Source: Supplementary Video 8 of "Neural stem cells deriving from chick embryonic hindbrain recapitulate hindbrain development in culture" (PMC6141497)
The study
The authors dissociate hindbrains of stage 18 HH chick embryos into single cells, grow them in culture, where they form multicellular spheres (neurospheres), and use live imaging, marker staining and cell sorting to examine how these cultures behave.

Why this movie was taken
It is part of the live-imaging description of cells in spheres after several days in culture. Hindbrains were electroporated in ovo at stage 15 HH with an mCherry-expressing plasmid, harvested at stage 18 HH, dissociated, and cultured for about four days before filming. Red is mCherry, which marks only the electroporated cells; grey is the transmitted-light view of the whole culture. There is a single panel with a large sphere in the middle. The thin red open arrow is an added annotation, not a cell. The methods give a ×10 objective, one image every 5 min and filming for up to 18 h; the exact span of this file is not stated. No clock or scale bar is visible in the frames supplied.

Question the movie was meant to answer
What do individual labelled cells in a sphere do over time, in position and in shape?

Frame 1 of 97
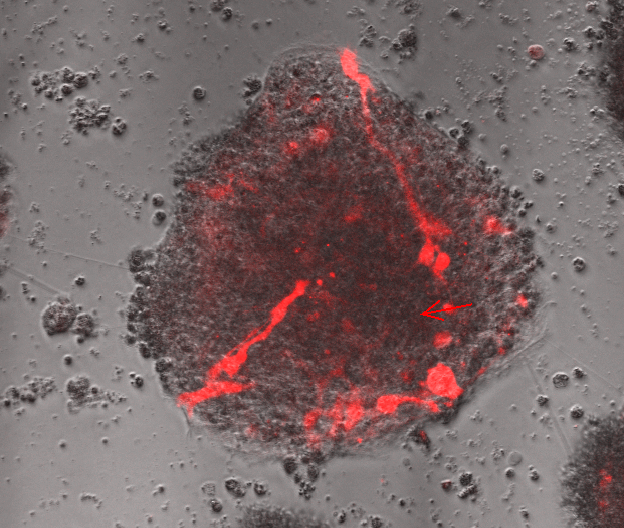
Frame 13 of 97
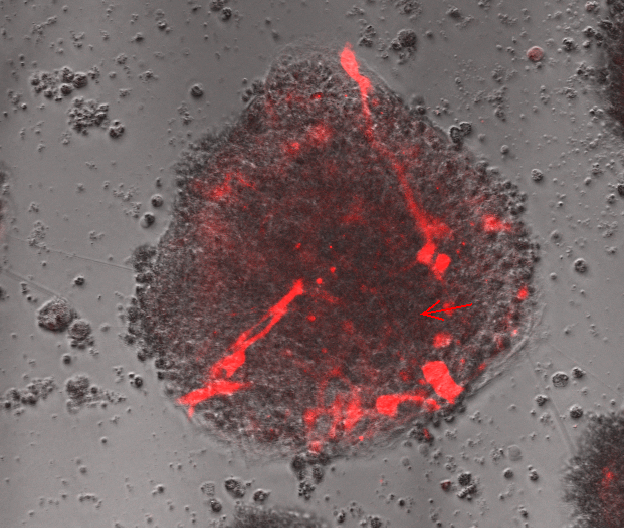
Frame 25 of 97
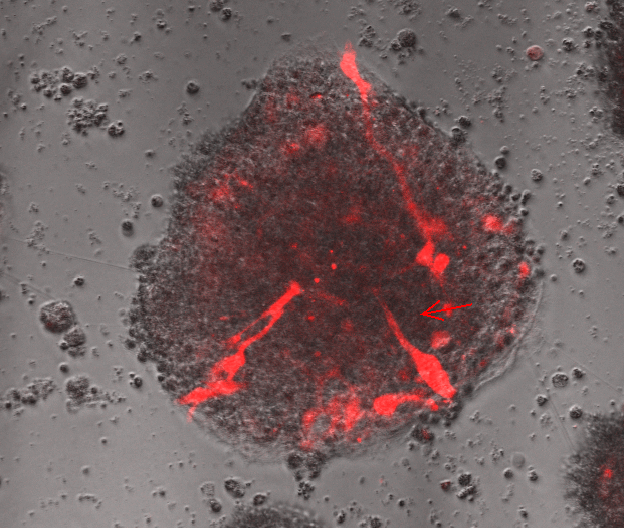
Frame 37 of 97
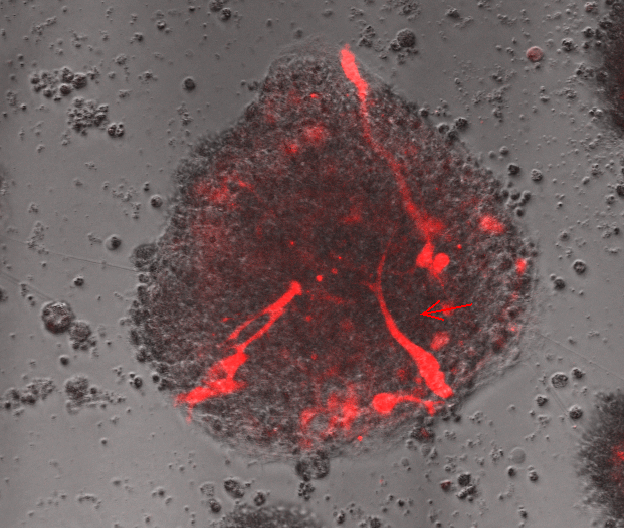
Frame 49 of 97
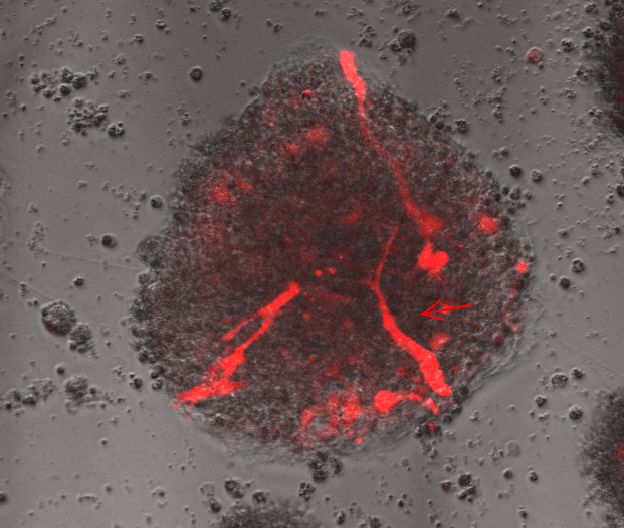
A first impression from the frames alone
One apparent neurite may be two processes, possibly of two sister cells, that later unzip. Seen: an unusually large round body becomes barrel-shaped with a slight waist, with two faint parallel threads inward. It makes one thick shaft. Around frames 75-85 a cleft opens at the blunt step and runs back toward the body, leaving a side branch whose tip hardly advances. Branching by tip outgrowth would look different. Established: bundled neurites can zip and unzip. Inference: the object may be a hidden division followed by two bundled daughter processes. Cytoskeletal splitting of one process also fits; no division is seen.

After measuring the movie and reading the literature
One thick nerve-like process splits into two arms
In one cell at the edge of one chick brain-cell sphere, a thick process grew along hair-thin threads that were already there and later split from a step on its side into two arms; no seam was visible before the split, so the movie does not show that there were two processes or two cells.

First, the tests this claim needs. Two nuclei, separate membranes and cytoplasmic continuity cannot be tested in this file. The one test that could be run, for a seam in the shaft before it splits, came out against two strands: 0 of 3 sites along the future cleft shows a central valley before frame 76, while the open cleft is found readily. Strands too close to resolve remain possible. Everything below is one cell and one event.

What is seen: the marked cell is round in frames 1-6. Two hair-thin threads run inward from it; against 300 random sites they are firm in frames 13-16 (2 of 300 as high) and weaker in 4-6 (8 of 300). The body lengthens and has a shallow waist that is gone by frame 14. A thick process follows the thread line, so it seems to reuse a track rather than pioneer one. Its leading front moves at 5.7 then 3.9 px/frame. A brighter region lags and slows to 0.58 px/frame; its edge is the blunt step, with a side filopodium.

Before the split the shaft widens on its left side (frames 64-75), then its middle thins and a cleft opens from frame 76. The crotch retreats 19 px while the tip advances about 14 px; later the crotch partly closes again. The first reader was right that the cleft runs toward the body and wrong that the tip hardly moves.

I now favour, narrowly, one process branching from a second growing edge with the sheet between its arms thinning (about 50%). Two apposed processes unzipping remains open (about 40%), supported by the two threads, the lagging front and an uneven cross-section nearer the body, but the threads meet beyond the step and so are not tied to the branch. Sister cells are about 15% within that. Round shape, retained threads and a waist would suit a division. But the waist heals and no second body separates in 80 frames, while one touching pair in the same field stays notched and a dividing cell in movie S1 forms lasting lobes. Red clipping in the body could hide a boundary.

The paper reports only a neurite extending on the sphere; Fig. 3B shows the branch without comment. Its clock implies about five earlier hours of recording that might show why the cell was round. Branching from sheets or growth cones and unzipping of shafts are published. None of five other movies offers a comparable cell. This is a modest single case with cell number unresolved.

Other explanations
1) Two closely apposed processes that unzip (about 40%, of one cell or two). For: two earlier threads, a lagging second front, a dim shoulder on the branch side, cleft retreat toward the body. Against: no seam at 3 of 3 sites before the split; both threads meet at (376,290), beyond the step, so neither is tied to the branch. Two touching strands could still be too close to resolve.
1a) The same, with sister cells from a hidden division (about 15%, within the 40%). For: round body with retained threads, elongation, brief waist. Against: the waist heals within about 6 frames; 0 of 1 bodies separates in 80 later frames, whereas 1 of 1 touching pair in the same field stays notched to the end and a dividing cell in S1 becomes lasting lobes. Clipping and overlap in depth keep it possible.
1b) Two unrelated labelled cells overlapping (about 5%, within the 40%).
2) Artefact of focus, projection or display (under 10%). The cleft persists for over 20 frames in mostly unclipped pixels; the waist is less secure.
A separate question is why the cell was round: withdrawal of an earlier process leaving retraction fibres, or mitosis. Neither is tested.

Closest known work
Nearest to the best reading: PMC8714070 (opened), mouse hippocampal neurons whose branches start from filopodia, lamellipodia, mixed forms or growth-cone splitting. Same: branch from a sheet or growth cone. Differs: here it starts at a lagging step along a shaft whose front is far ahead, in a neurosphere.
PMC5478281 (opened): zipping and unzipping of axon shafts in mouse olfactory explants. Same: a junction that moves both ways. Differs: known separate axons; here two shafts are not shown.
PMC5290330 (opened): dividing human neuroepithelial cells retract the basal process and both daughters regrow one with a growth cone; radial glia keep theirs; splitting of the process during division is cited as a proposal. Differs: no division shown here.
PMC3549987 (abstract only): growth-cone bifurcation of zebrafish motor axons.
A 2008 paper recalled on basal process division before anaphase was not found.
Left as new: only this single example, growing along earlier threads and splitting from a lagging step in a chick hindbrain neurosphere.

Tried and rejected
My first reading, two apposed strands as most likely, was lowered after the seam test found no pre-existing line at 3 of 3 sites. Counting nuclei: body clipped, and dim patches at the shaft base (frames 60-97) cannot be assigned. Volume change: prevented by clipping. The lower-left labelled structure as an internal repeat: strands and a gap are visible, but slit area gave no consistent track, so it is not counted. One tip value (frame 88, 26.5 px) is a threshold failure.

